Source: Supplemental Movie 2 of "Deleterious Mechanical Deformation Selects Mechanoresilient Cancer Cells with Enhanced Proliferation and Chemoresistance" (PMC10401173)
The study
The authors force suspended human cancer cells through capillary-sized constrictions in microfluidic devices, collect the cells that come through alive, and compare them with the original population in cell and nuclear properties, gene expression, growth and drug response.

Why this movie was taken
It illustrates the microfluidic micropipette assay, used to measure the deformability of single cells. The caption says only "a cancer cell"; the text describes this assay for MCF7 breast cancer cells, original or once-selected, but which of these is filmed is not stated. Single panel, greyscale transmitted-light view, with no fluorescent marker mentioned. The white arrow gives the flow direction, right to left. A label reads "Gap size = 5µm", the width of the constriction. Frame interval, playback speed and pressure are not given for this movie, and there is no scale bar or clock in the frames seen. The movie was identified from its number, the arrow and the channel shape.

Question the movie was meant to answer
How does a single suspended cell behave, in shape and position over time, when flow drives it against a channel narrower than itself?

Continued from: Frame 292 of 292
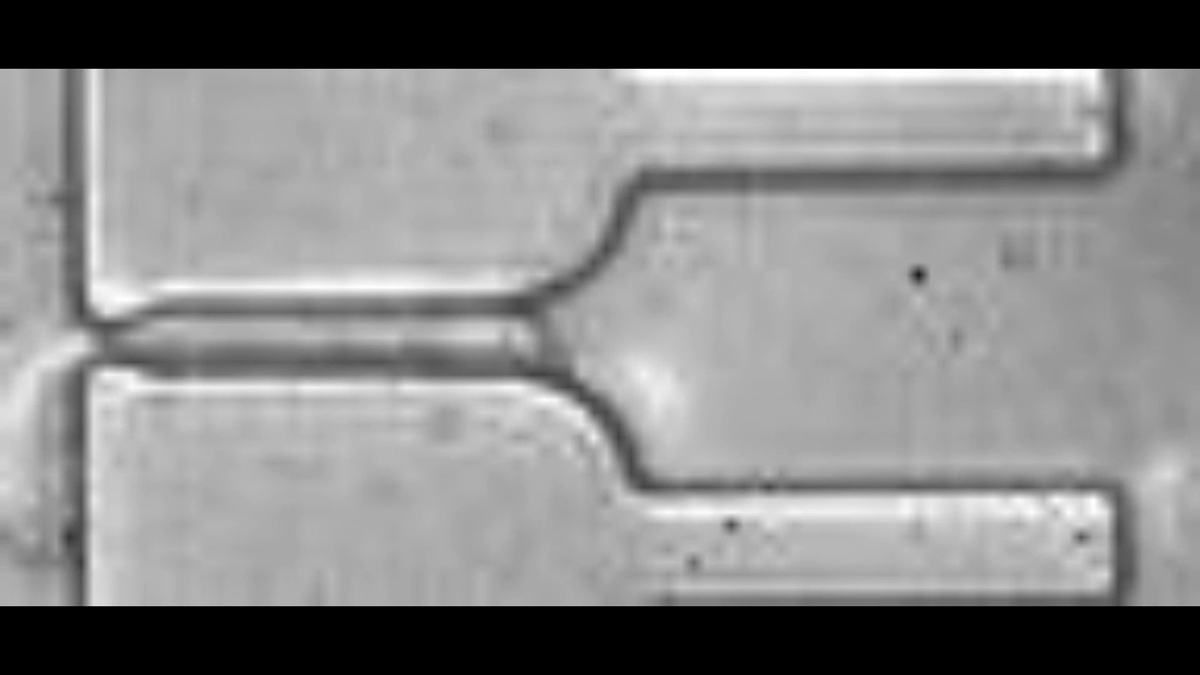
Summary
A suspended cancer cell, probably MCF7, plugs a funnel and is pushed by flow into a 5 µm channel. Its actin cortex, keratin network, viscous cytoplasm and nucleus would together set how fast it yields. The channel is empty through frame 44. The cell arrives at frame 45 and seats by frame 46, with a body about four channel widths across. A tongue then enters, quickly at first and ever more slowly, while the rounded rear follows by less, as volume moves from the wide body into the narrow channel. Between about frames 153 and 200 the rear almost pauses while the tip still creeps. The rear and contents then move again, and the front enters the exit taper at about frames 215–220. The contents speed up from about frame 250, material appears beyond the neck from about frames 262–264, and the rear advances fastest at frames 271–272. Release slows at once and is nearly at a standstill from about frame 278; at frame 292 the cell still fills the channel and spans the neck. Times are frame numbers because the frame interval is unknown.

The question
The movie answers the question partly. In shape, the cell changes from a broad, round-backed plug (frame 46) to a round body with a lengthening tongue (frames 56, 153), then to an elongated form with a lobe spreading beyond the neck (frames 271–292). In position, it moves in phases: rapid seating, decelerating creep, a near-pause of the body, renewed and then abrupt advance, and arrest at the neck. This fits a viscoelastic body under load. Complete exit and recovery of shape are not shown. Without pressure, time or a scale bar, stiffness and viscosity cannot be calculated, and a changing drive cannot be excluded. One cell of unstated selection history supports no comparison.

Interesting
First, creep gives way to sudden release (frames 265–272), then arrest. Release could reflect the shrinking body, as liquid-drop models of aspirated T cells would predict [PMC10225623], the widening tip, or the nucleus yielding at the throat. I am confident of the sequence, less of the exact speeds because of compression, and unsure of the cause. Imaging labelled nuclei at known pressure, with and without lamin A/C depletion, would test this.

Second, the border inside the tongue travels with the tip (to about frame 142), nearly pauses (to about 195), moves again, then rushes to the exit taper (frames 270–273), where it stops as release slows. It could be the front of the nucleus. In another movie of this study, a lamin-labelled nucleus in a channel of the same shape enters behind its own decelerating tongue, then speeds up and ends stretched along the channel with its front near the neck. That is a different cell, so confidence is low to moderate; the border may instead mark dense cytoplasm or be partly optical. Transmitted light and a nuclear label in the same cell would decide.

Third, the visible rear shows no bleb during prolonged loading, suggesting that cortex and membrane stay attached there. Confidence is moderate for the rear and low for the front, whose lobe leaves the field. The study's movie of a rupturing cell shows a smooth front lobe that bursts while the body hardly shrinks; here the body does empty as the lobe grows, which favours bulk exit, but later rupture cannot be excluded. Membrane and actin labels, with ezrin inhibition and a dye-entry test for rupture, could check this.

